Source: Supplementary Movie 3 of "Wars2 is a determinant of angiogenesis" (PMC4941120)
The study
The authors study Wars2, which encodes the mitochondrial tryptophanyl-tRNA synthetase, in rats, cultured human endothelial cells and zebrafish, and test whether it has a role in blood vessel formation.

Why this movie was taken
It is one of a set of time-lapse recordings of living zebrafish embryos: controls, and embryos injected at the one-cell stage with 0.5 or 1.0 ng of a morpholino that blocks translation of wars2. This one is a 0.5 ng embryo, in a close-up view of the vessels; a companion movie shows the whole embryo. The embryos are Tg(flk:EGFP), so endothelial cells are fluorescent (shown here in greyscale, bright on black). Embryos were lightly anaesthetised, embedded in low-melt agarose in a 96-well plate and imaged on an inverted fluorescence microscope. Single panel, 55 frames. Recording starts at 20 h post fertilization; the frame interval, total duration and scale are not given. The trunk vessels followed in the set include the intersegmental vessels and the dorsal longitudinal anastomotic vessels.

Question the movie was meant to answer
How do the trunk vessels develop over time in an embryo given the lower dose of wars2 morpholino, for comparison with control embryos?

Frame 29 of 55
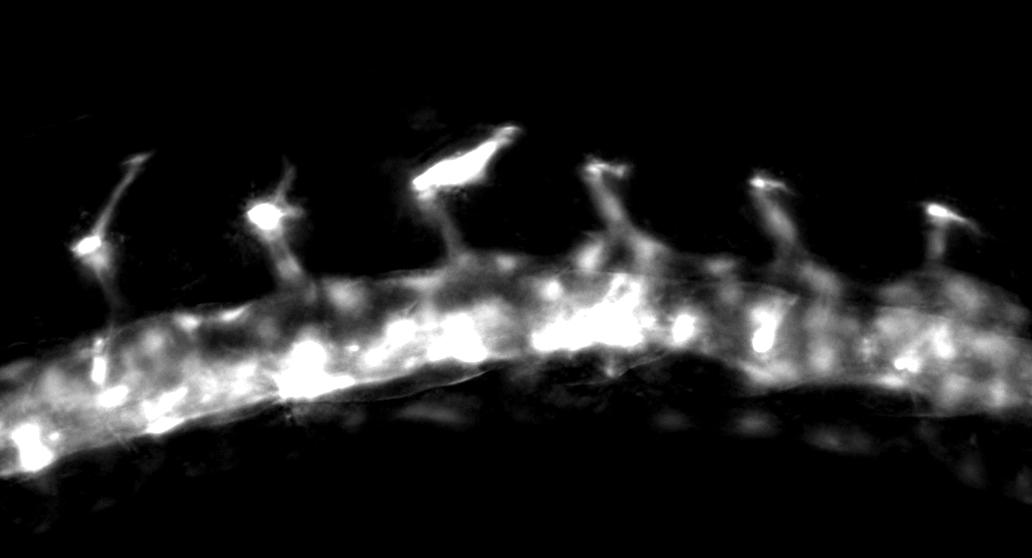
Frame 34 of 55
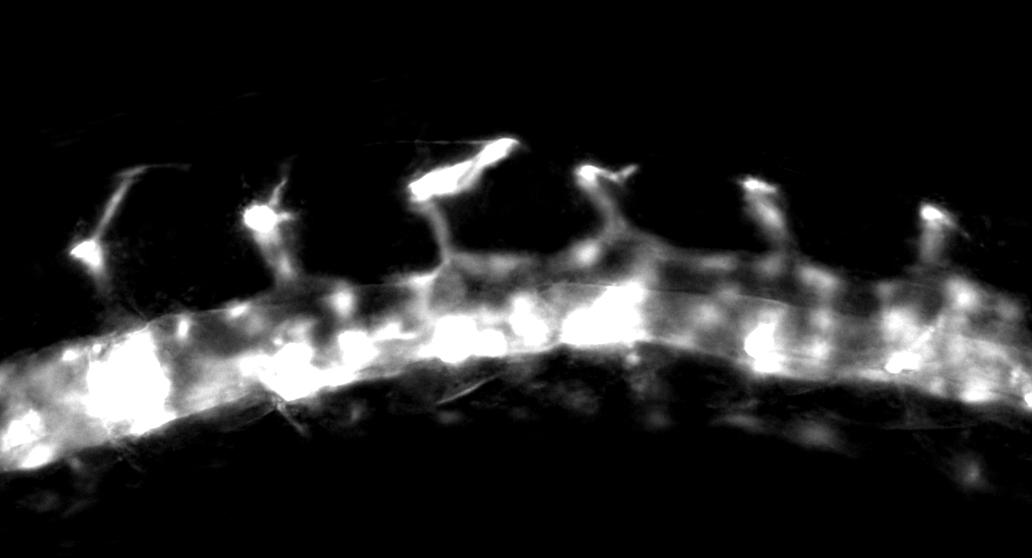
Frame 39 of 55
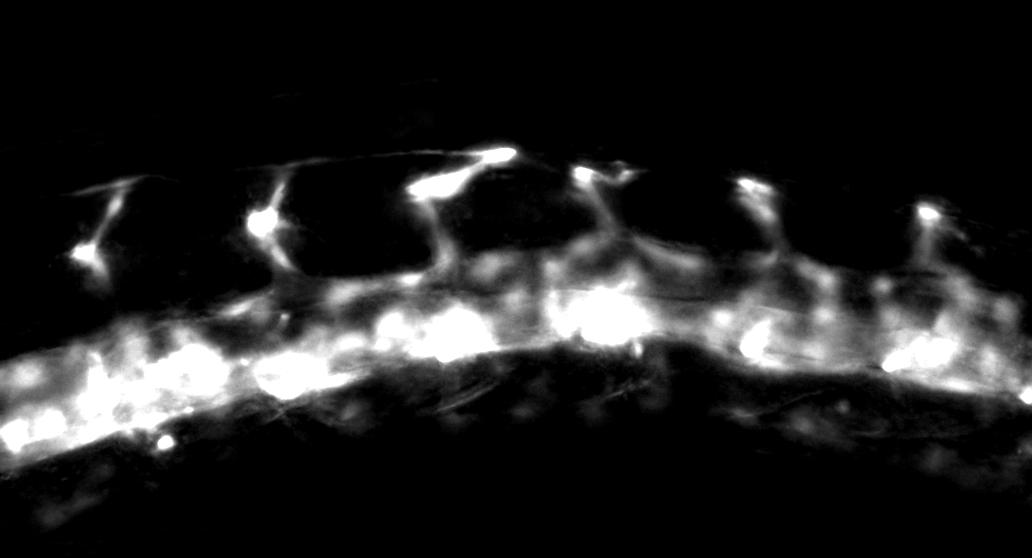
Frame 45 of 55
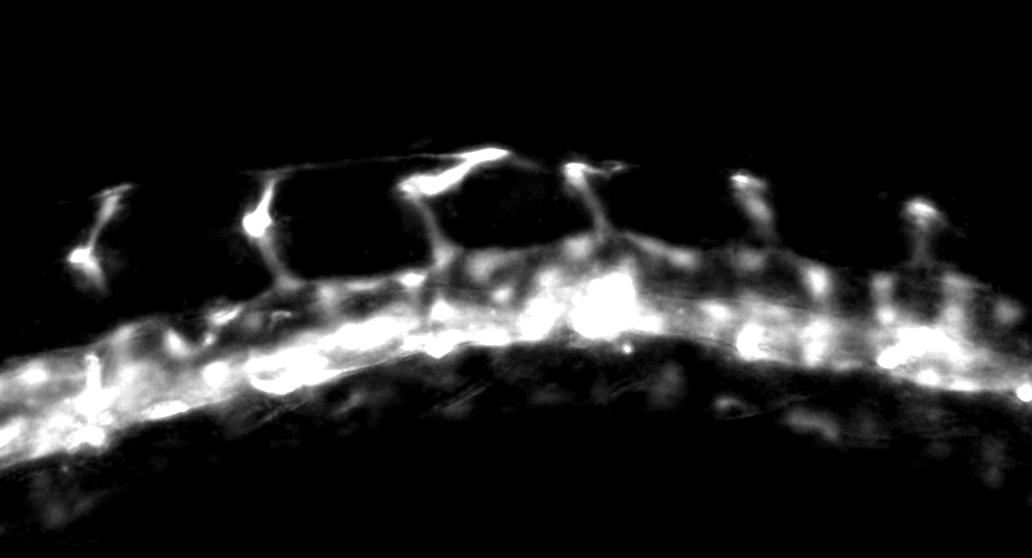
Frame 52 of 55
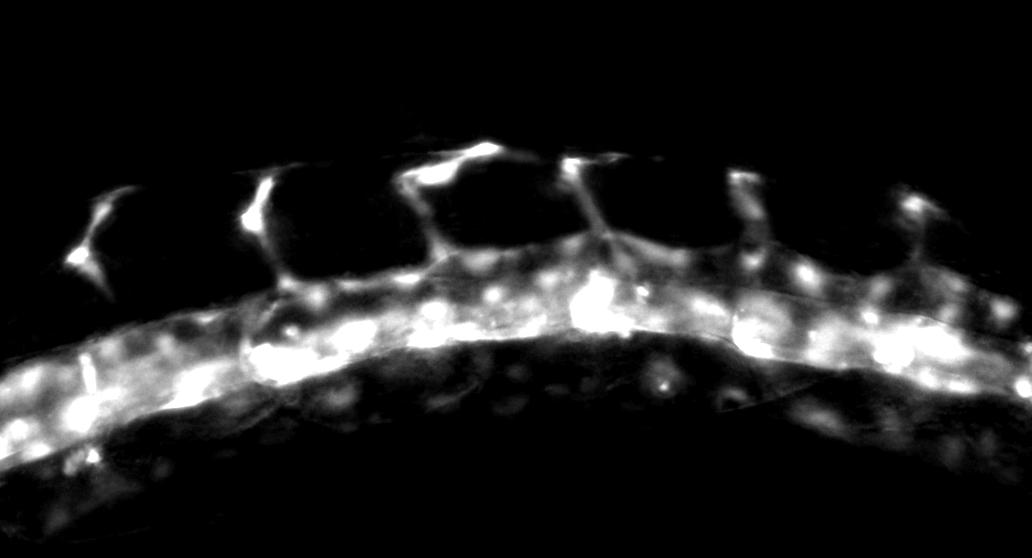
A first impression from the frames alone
Tips spread sideways at one shared low level; the bridge may be a premature mid-trunk connection, not the start of the dorsal longitudinal vessel. Frames: the fourth to sixth sprouts stop climbing and form hooks or T-shapes at about the height where the second and third tips later make their bridge. My earlier notes record control sprouts about twice as tall. If so, the tips switched from climbing to longitudinal growth at about half the normal height, and I was probably too quick to call the bridge a first dorsal-vessel contact. Established knowledge: in zebrafish, sprouts often pause near the horizontal myoseptum before climbing on. Inference: tip cells may be held at this checkpoint and make lateral contacts there. This would be a different defect from simple slow growth.

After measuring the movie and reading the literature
Sprouts linger near the normal mid-trunk pause level
In one zebrafish embryo given a low dose of wars2 morpholino, new trunk vessels stayed near the height where the sprouts of one control embryo paused only briefly, and one thin, fading cell process linked two of them at about that height.

What could not be tested comes first. These films have no marker for the horizontal myoseptum or neural tube and no measure of embryo roll, and there is one embryo per condition. The idea of a checkpoint is therefore untested, and its prediction of one shared level fails at the higher dose.

In normal trunks the leading sprout cell typically divides at the horizontal myoseptum before a daughter goes on to build the dorsal vessel. In the control film, sprouts sit at 115-137 px above the aorta in frames 10-14, then step up; 6 of 6 end at 196-232 px. In the 0.5 ng embryo 0 of 6 do so, ending at 91-143 px. All 6 spend 19-47 frames in the 95-145 px band, against 13-18 for control sprouts. The hold is near-flat rather than strict: two of three later sprouts still gained 21-23 px. The 1.0 ng sprouts also stay short, but at about 80-86 px, and spend only 0-4 frames in that band.

The bridge is real. It covers 127 of 130 columns at frame 42 and fades to 33 by frame 54, with none in a test band above; the companion film of the same embryo repeats it. It lies about 115 px above the aorta, against about 220 px for the control dorsal vessel, or 0.61 of trunk height against 0.79-0.90. It spans 1 of 5 gaps, and none was seen at 1.0 ng.

Other measurements weaken the story. The cells that make the bridge did not climb and stop; they were already at 141 and 172 px in the first frames. Hooked tips also occur during the control pause. The morphant trunk appears only about 0.7 as tall, and a second control line, probably the far-side dorsal vessel, lies at 0.53-0.62 of trunk height, matching the bridge. A low or rolled dorsal vessel thus remains a serious rival, although in the detail view that line is higher than the bridge.

The paper reports delay and missing dorsal links; Fig. 3g and Suppl. Fig. 12 show gaps and, at 48-50 hpf, full-height vessels in other embryos. I found no pause level or mid-trunk link there. Both have precedents: mid-somite stalling in nr2f1b morphants and links at the myoseptum in svep1/flt1 morphants.

Verdict: delayed sprouts near the normal pause height, with one transient side contact, in one embryo. A distinct wars2 checkpoint defect is not shown.

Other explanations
1. The bridge is a genuine but low first DLAV segment, lowered in projection by a small trunk and roll: about 25%. For: a second longitudinal line in the control, probably the far-side DLAV, lies at 0.53-0.62 of trunk height, the same fraction as the bridge; morphant trunk about 0.7 of control. Against: in the detail view that line is about 150-170 px above the aorta, higher than the bridge, and neighbouring tips are also low.
2. Simple slow growth without any checkpoint, as the account of tip height (not exclusive of 1): about 35%. For: two of three later sprouts creep up 21-23 px; the 1.0 ng embryo levels off at a different height, as a dose-dependent shortfall would. Against: rise is small over 30 frames after a fast start.
3. A specific wars2 defect switching tips from climbing to longitudinal growth: about 8%. For: hooks, one bridge. Against: hooked tips in the control pause, bridge cells that never climbed, 1 bridge in 5 gaps, none seen at 1.0 ng.
4. Pixel, compression or focus artefact: under 3%; two recordings and the empty-band test.
5. Anaesthetic, reduced flow or general morpholino toxicity as contributor: not testable here; the control was filmed under the same described conditions.

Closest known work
NEAREST: PMC8977097 (opened): svep1/flt1 double morphants in tricaine have abnormal connections between arterial intersegmental vessels in the region of the horizontal myoseptum in 26 of 280 somites (9.3%), never in controls; 8 of 26 had a lumen. Same: mid-trunk sprout-to-sprout link. Differs: genes, 48 hpf, excess tip-cell context.
PMC4647328 (opened): nr2f1b morphants, 89% of vessels stalled mid-somite at 30 hpf against 7% in controls; notes that Notch activation also stalls them there. Same: stall level. Differs: gene; no bridge in passages read.
PMC8412281 (opened): sema3fb mutants have stunted, slowed sprouts that recover by 48 hpf; states the leading cell typically divides at the horizontal myoseptum and a daughter goes on to form the DLAV. Same: delay with recovery. Differs: gene.
PMC4941120 (source, opened): same embryos; delay and missing links only.
PMC4720519 (opened): no match to search words. Others in checks seen as abstracts only.
LEFT AS NEW: only that one wars2 morphant embryo shows one transient link at this height while its sprouts are still short.

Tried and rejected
Tip height from each sprout's own base was noisy because the detector took the stalk as aorta; replaced by the aortic edge between sprouts. Main-movie dorsal outline: background clipped to zero, not visible even averaged, so the companion was used. Rejected: that the bridge cells climbed to the level (already there in frame 1); that hooked tips are special to morphants (seen in the control pause); that both doses share one level (1.0 ng lower); artefact (companion and empty-band test). Not run: placing the myoseptum, measuring roll, measuring the 1.0 ng whole-embryo movie.

